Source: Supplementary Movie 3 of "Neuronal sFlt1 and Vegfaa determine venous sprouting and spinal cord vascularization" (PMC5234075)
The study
The authors ask how signals exchanged between spinal cord neurons and nearby vessels control vessel growth in the zebrafish trunk. They study flt1, which encodes membrane-bound and soluble forms of a receptor that binds the growth factor Vegfaa. The ka601 allele is a CRISPR-made 1-nucleotide deletion in exon 3, affecting both forms.

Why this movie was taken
It shows a living flt1 ka601/+ heterozygote, with companion movies of a homozygous mutant and a wild-type sibling. Vessels are red (kdrl:HRAS-mCherry) and endothelial nuclei green (fli1a:nEGFP). It is a single-panel confocal time-lapse of the trunk vasculature, including intersegmental vessels; embryos were mounted in agarose with tricaine. Arrowheads (white, pink) were added by the authors to mark endothelial cell behaviour of interest. The printed clock (hours:minutes post fertilization) runs from 58:00 to 70:58 hpf over 30 frames, about 27 min apart if evenly spaced. Scale bar 20 µm.

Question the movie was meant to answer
How do endothelial cells and their nuclei in the trunk vessels behave over this period when one flt1 copy is mutated, and does vessel shape change?

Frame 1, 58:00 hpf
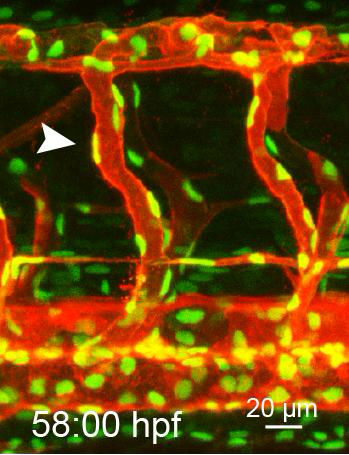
These are the trunk vessels of a zebrafish embryo, whose endothelial cells carry membrane-bound HRAS-mCherry and nuclear EGFP. Intersegmental vessels climb between the axial vessels (dorsal aorta above, cardinal vein below) and the dorsal longitudinal anastomotic vessel, passing the unlabelled notochord and spinal cord. In earlier development, sprouts from the aorta build the first intersegmental vessels, and later sprouts from the vein convert some of them into veins. Vegfaa drives endothelial migration and division. Flt1 binds it tightly but signals weakly, so both its membrane and soluble forms act as a sink that limits the ligand reaching Kdr/Kdrl receptors. This movie asks whether one intact flt1 copy supplies enough of that sink to keep these vessels from sprouting.

At 58 hpf the network is already connected. Both prominent intersegmental vessels are open tubes, with flattened, elongated nuclei lying along their walls, and neither shows an obvious side sprout at spinal cord level. The marked vessel's base seems to angle across the aorta toward the vein, so it may be venous, though one frame cannot settle this. Thin strands run along the horizontal myoseptum, probably parachordal cells. Fainter vessels behind are probably the opposite side's set. The dim mCherry-poor nuclei may belong to fli1a-expressing non-endothelial cells.

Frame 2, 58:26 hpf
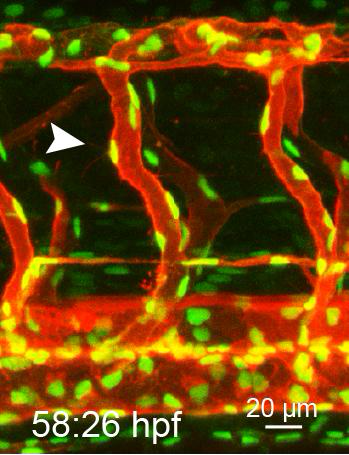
An endothelial cell in the marked vessel's wall has begun probing the tissue beside the spinal cord. At least two hair-thin, HRAS-mCherry-positive filopodia now reach out from beside its nucleus, one toward the arrowhead and a longer one, nearly 20 µm, curving ventrally. Neither was visible 26 minutes earlier. Actin polymerization can build such protrusions within minutes, and in sprouting vessels elsewhere their membranes carry VEGF receptors. Probably this cell is sensing Vegfaa that the reduced Flt1 sink no longer fully captures, although the frames show neither the ligand nor signalling.

This is exploration rather than a sprout so far. The nucleus remains flattened in the wall, no cell body has moved out, and the tube stays open with its shape unchanged. Filopodia often retract, so this could be ordinary transient probing. One neighbouring intersegmental vessel seems to put out only a short, faint hair at the same level, so the marked cell is the most active here but may not be the only one. All vessels and nuclei shifted together, so that displacement is not migration.

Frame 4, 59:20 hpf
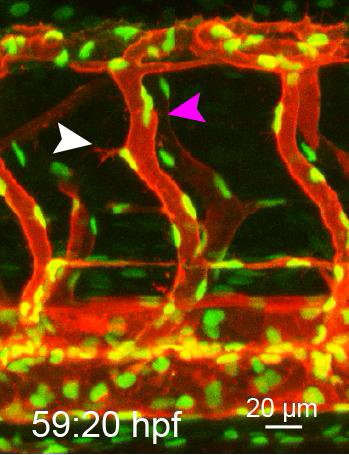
The probing endothelial cell is now committing more of its body to the protrusion, which looks like an early sprout. Over 54 minutes, its hair-thin filopodia gave way to a thicker HRAS-mCherry-positive stalk, roughly 15 µm long with a branched tip, while the long ventral filopodium disappeared. Probably Rac- and Arp2/3-driven branched actin has widened one favoured protrusion while others retracted, as in tip cells elsewhere. The nucleus has tilted, its dorsal end bulging out of the wall at the stalk's base. This may mean the cell's cytoskeleton is pulling it outward, but it has not left the vessel.

On the opposite wall, fine, faint processes reach out beside a stacked, overlapping pair of nuclei at the second arrowhead, so a second cell may be starting to probe. A neighbouring intersegmental vessel also extends fine filopodia, up to about 10 µm long, at the same level, so probing is not confined to one vessel. The parent tube remains open, with no visible new lumen in the stalk. Lowered Flt1 could favour this, but the heterozygote alone cannot show it.

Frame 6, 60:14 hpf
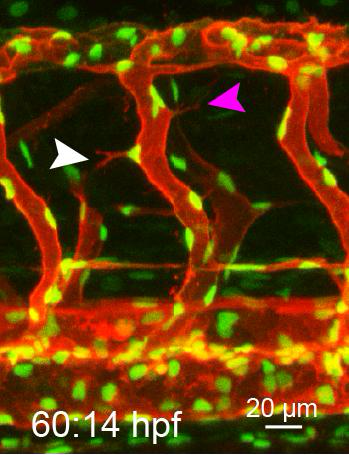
The first endothelial cell is strengthening its sprout, and a second cell on the opposite wall has now clearly begun to reach out. The first cell's several ragged branches have resolved into one stalk with a two-pronged tip, about 17 µm long and so barely longer than before. It is remodelling its leading edge more than advancing. Its nucleus has changed from a flattened spindle to a triangle pointing into the stalk, which strengthens the earlier idea that it is under outward pull, probably from actomyosin linked to the nuclear envelope. The nucleus still sits at the vessel wall, so the cell has not migrated out.

The second cell's process, about 15 µm long, appeared mostly within the last 27 minutes, and the wall is drawn into a small peak at its base. Farther ventrally, another wall cell extends a thin process of about 8 µm toward the deeper vessel. The neighbouring vessel fans out short filopodia at 59:47 but has withdrawn them by 60:14. Vegfaa availability might be raised along several vessels, with only the marked one building thicker protrusions; the frames do not show the ligand. The parent tube remains open, and no protrusion shows a lumen.

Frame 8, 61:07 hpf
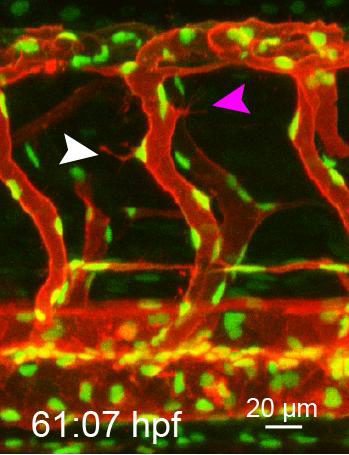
The first endothelial cell is rebuilding its protrusion rather than extending it. The single stalk with a forked tip first spread into a T shape, then gave way to a thinner, kinked process with short branches near its base. Its reach stays close to 17-20 µm, so the strengthened stalk did not lead to an advance. Probably its actin-rich branches are extending and collapsing faster than adhesions can stabilize them. The nucleus stays triangular at the wall, so any outward pull has not moved it out.

The second cell's process has also changed, with a thicker base and short branches, while the wall there remains peaked. The two stacked nuclei beside it have shifted from a notched, overlapping outline into one line along the wall, and neither moves outward.

In the deeper vessel behind, a cell almost certainly divides: at 60:41 its nucleus dims while EGFP spreads along the cell, as expected when the nuclear envelope breaks down, and two smaller nuclei stand in its place by 61:07. Division can accompany ordinary growth, so it does not implicate reduced Flt1.

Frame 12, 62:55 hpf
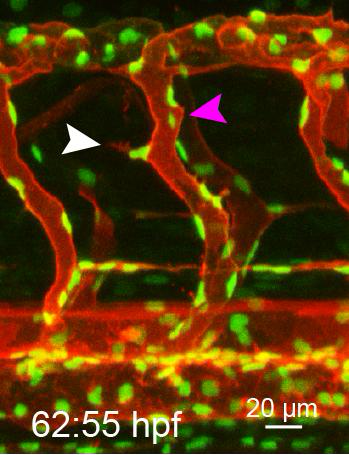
The first endothelial cell is now moving its body outward, after first pulling its protrusion in. Through 62:28 its process shrank to a ragged tuft about 6 µm long. By 62:55 its nucleus had turned perpendicular to the wall and jutted outward behind a renewed brush of filopodia. Probably actomyosin draws the nucleus toward the leading edge, although its rear still touches the vessel.

At the base of the second protrusion a wall cell almost certainly divides. The more ventral of the two stacked nuclei loses its compact EGFP at 62:01, leaving a dim, spread patch, and two small nuclei follow at 62:28. The branched process there shrinks to a small wall peak in the same step, though the frames do not show which cell owns it. Farther ventrally, a third cell divides too: EGFP floods its elongated body at 62:28 and two compact nuclei follow. Its short process is missing at that moment and back by 62:55. Rounding might cause such losses, but dividing zebrafish tip cells elsewhere keep their filopodia active (PMC4610218). A myoseptal cell shows a similar sequence, so proliferation is widespread. The parent tube keeps its shape, and no lumen enters the protrusions.

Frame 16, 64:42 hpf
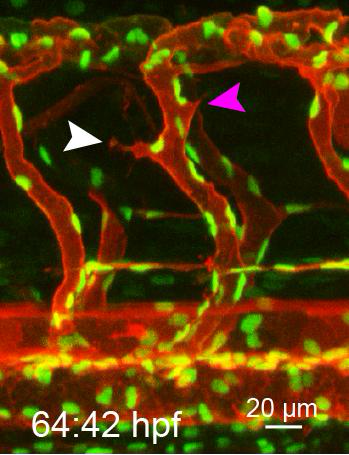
The first endothelial cell's outward move has proved reversible. By 64:15 its nucleus had rounded up and sat about 8 µm outside the wall, joined by a narrow neck, while a thin, branched process reached roughly 30 µm. Within the next 27 minutes nucleus and tip both fell back about 8 µm, while HRAS-mCherry-rich cytoplasm broadened the stalk ahead of the nucleus. Probably rear adhesions and junctions to neighbouring cells held, so tension recoiled the body; loss of grip at the tip is an alternative.

The second protrusion is growing again: its small peak has become a cone with a fine tip. One of the new nuclei beside it swells into a round bulge at the cone's base at 63:48 and 64:15, then draws back toward the wall by 64:42. So this side also shows a brief nuclear shift toward its protrusion that does not carry a cell out. Farther ventrally, two new nuclei separate along the wall, supporting the earlier division, and the short process there is gone by 64:15. Near the dorsal anastomosis, clustered nuclei change outline, probably by sliding past one another. The parent lumen stays open, with none visible in either protrusion.

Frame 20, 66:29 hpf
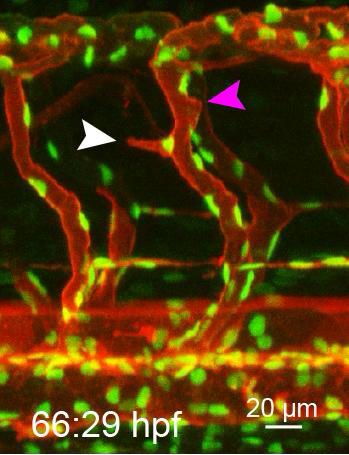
The first endothelial cell is consolidating its protrusion without leaving the vessel. Its ragged, branched tip became a tapered process by 65:36, then a thicker, blunt stalk reaching about 22 µm beyond the nucleus, with few filopodia left. Probably the actin at its leading edge has become less active while cytoplasm fills the stalk, which could be a lull or the start of withdrawal. At 66:03 its nucleus stretched into the stalk base, and 26 minutes later it was compact at the wall again. This second brief excursion supports the idea that an anchored rear resists outward pull.

The second cell has traded its pointed tip for a broad, blunt shoulder that reaches less far. A nucleus near its base has apparently slid several micrometres ventrally, so the cell body is not following the protrusion. The shoulder might hold a small outpocketing of the parent lumen, but the membrane marker cannot settle that. Neither cell has formed a new vessel branch. The marked tube and one neighbouring intersegmental vessel are both narrowing, the neighbour from about 15 to 13.5 µm between 65:09 and 66:29, and that neighbour's outline is becoming uneven although it has no sprout. This suggests a vessel-wide change, perhaps in flow or wall tension, rather than a result of sprouting.

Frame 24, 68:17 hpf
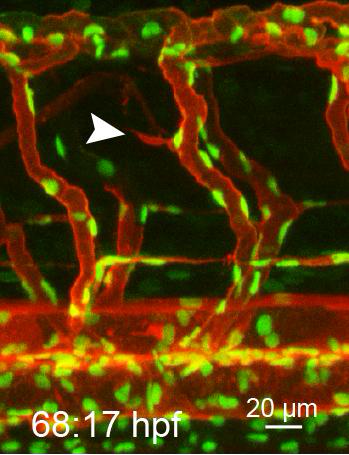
The first endothelial cell is holding its protrusion but thinning it. The stalk loses its blunt bulk by 67:23, and by 68:17 it is a slender, curved process with a constricted base and a fine tip. Its reach stays near 20 µm, so the lull at 66:29 has led to neither clear withdrawal nor advance. Its nucleus has settled back into an oval along the parent wall. Probably less cytoplasm is being pushed into the stalk and outward tension on the nucleus has eased, while adhesions still hold the tip.

The second cell has given up its separate protrusion. Its angular shoulder puts out a short spike at 67:23, then smooths into a rounded bulge continuous with the vessel wall. Probably the cortex has contracted, or blood pressure and junctional tension have rounded the wall.

The result is a kinked, open parent tube rather than a new branch. One neighbouring intersegmental vessel, with no sprout, has also become visibly stepped, so the kinking here does not depend on a protruding cell.

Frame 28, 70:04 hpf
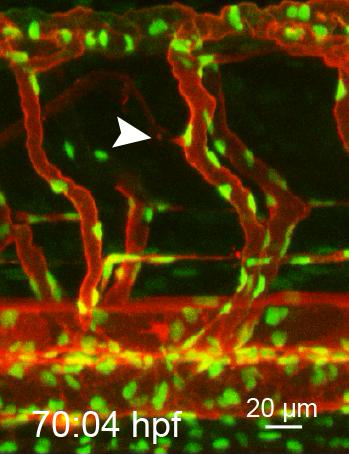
The first endothelial cell is withdrawing its protrusion, so the vessel is losing its would-be branch. The slender process shortens to a stubbier form by 68:44, tapers into a faint thread by 69:11, and by 70:04 is a pointed stump about 6 µm long. Probably the tip's adhesions let go and actomyosin pulled membrane and cytoplasm back into the cell, with too little new actin at the tip to replace it. The thinning at 68:17 was probably the start of this retreat. A faint speck just beyond the stump lies at the end of a thin strand running ventrally from the deeper vessel, so it probably belongs to that strand rather than being shed membrane. Whether the sprout ever touched the strand cannot be told from a flattened view.

The nucleus points briefly outward at 69:37, then flattens against the wall, so the cell has stayed in its parent vessel. The second cell's rounded bulge sends out nothing new, and the tube remains kinked and open. In the dorsal anastomosis, two nuclei that were already separate come together, overlap and part again, so cells there are shifting position rather than dividing.

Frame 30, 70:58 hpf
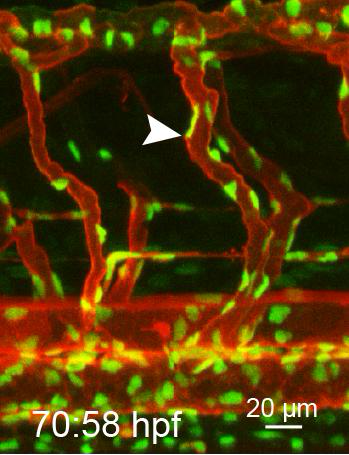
The first endothelial cell has completed its retreat and rejoined the wall. By 70:31 its stump is a small nub with the nucleus bunched behind it. By 70:58 no protrusion remains, and the nucleus has stretched along the wall from about 14 to 20 µm, mostly dorsally. Probably outward traction has ended, and junctions, wall tension and perhaps blood flow now flatten the cell. The marker arrowhead covers the place of the faint distal speck, so its fate is unknown.

Motility continues elsewhere. On a strand leaving a deeper vessel, two nuclei that had come to overlap lie apart again, which looks like sliding rather than a new division. A myoseptal nucleus crossing the marked vessel has apparently slid about 19 µm along its strand, and the next nucleus has moved the same way by about 12 µm. The second cell's bulge makes no new sprout.

Over 13 hours, probing cells have left a kinked but open tube and no added branch. This fits one flt1 copy still restraining stable sprouting, but one embryo cannot show whether probing is increased.

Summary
Endothelial cells in an open vessel can send actin-based protrusions into tissue where Vegfaa is available. Flt1 captures Vegfaa and so restrains this, and here one flt1 copy is mutated. At 58:00 hpf the intersegmental vessels were already connected tubes. From 58:26, a cell in the marked vessel extended filopodia beside the spinal cord, then built a branched process by 59:20. A second protrusion on the opposite wall joined by 60:14, and a neighbouring vessel put out only short filopodia that were gone by then. A wall cell beside the second protrusion divided at about 62:01-62:28. The first cell's nucleus turned outward at 62:55 and sat about 8 µm outside the wall at 64:15, while its process reached about 30 µm; both fell back by 64:42. The second protrusion rounded into a wall bulge by 68:17, and the first thinned, shrank and was gone by 70:58, its nucleus flat in the wall again. Probably anchorage to neighbouring cells and weak adhesion at the tip prevented escape.

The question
The movie answers this partly. Over 13 hours, the marked vessel's cells probed, at two main sites and briefly at a third, and retracted; none moved out or formed a new branch. One nucleus made reversible excursions (62:55, 64:15); others divided or slid within vessels. Vessel shape did change: the marked tube became kinked and so did a neighbour without sprouts. In the companion movies, the wild-type vessels show no such protrusions up to 68:17, while in the homozygote a sprout crosses to the next vessel at about 62:30 and its nucleus has moved along it by 65:36. The heterozygote therefore looks intermediate. With one embryo per genotype this does not prove a dosage effect, and Vegfaa signalling is not visible.

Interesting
First, the tubes narrowed as they kinked: the neighbour from about 15.5 µm at 64:15 to 11 µm at 70:58, the marked vessel from about 16 to 13 µm. A wild-type vessel narrowed about 10-15% by 68:17, so part may be age, falling flow or long mounting. The narrowing is clear here; its cause and link to genotype are not. Measure diameter and blood-cell speed in all genotypes, and in unmounted siblings.

Second, the first cell's nucleus left the wall line and returned, whereas the homozygote's sprout nucleus left for good. An anchored rear or intact junctions may set a threshold for sprouting. The excursion is clear; the mechanism is a guess. Image VE-cadherin and actin reporters, then cut the stalk or neck by laser and measure recoil.

Third, the marked vessel built thick protrusions while a neighbour of the same genotype made only short-lived filopodia. In another flt1 mutant that affects the soluble form, ectopic sprouts come mostly from venous intersegmental vessels (PMC5123865), and the marked vessel may be venous. Local Vegfaa or flow could also matter, and this rests on one vessel. Trace each vessel's origin and flow, use a Vegf-signalling reporter, and mosaically change neuronal vegfaa.

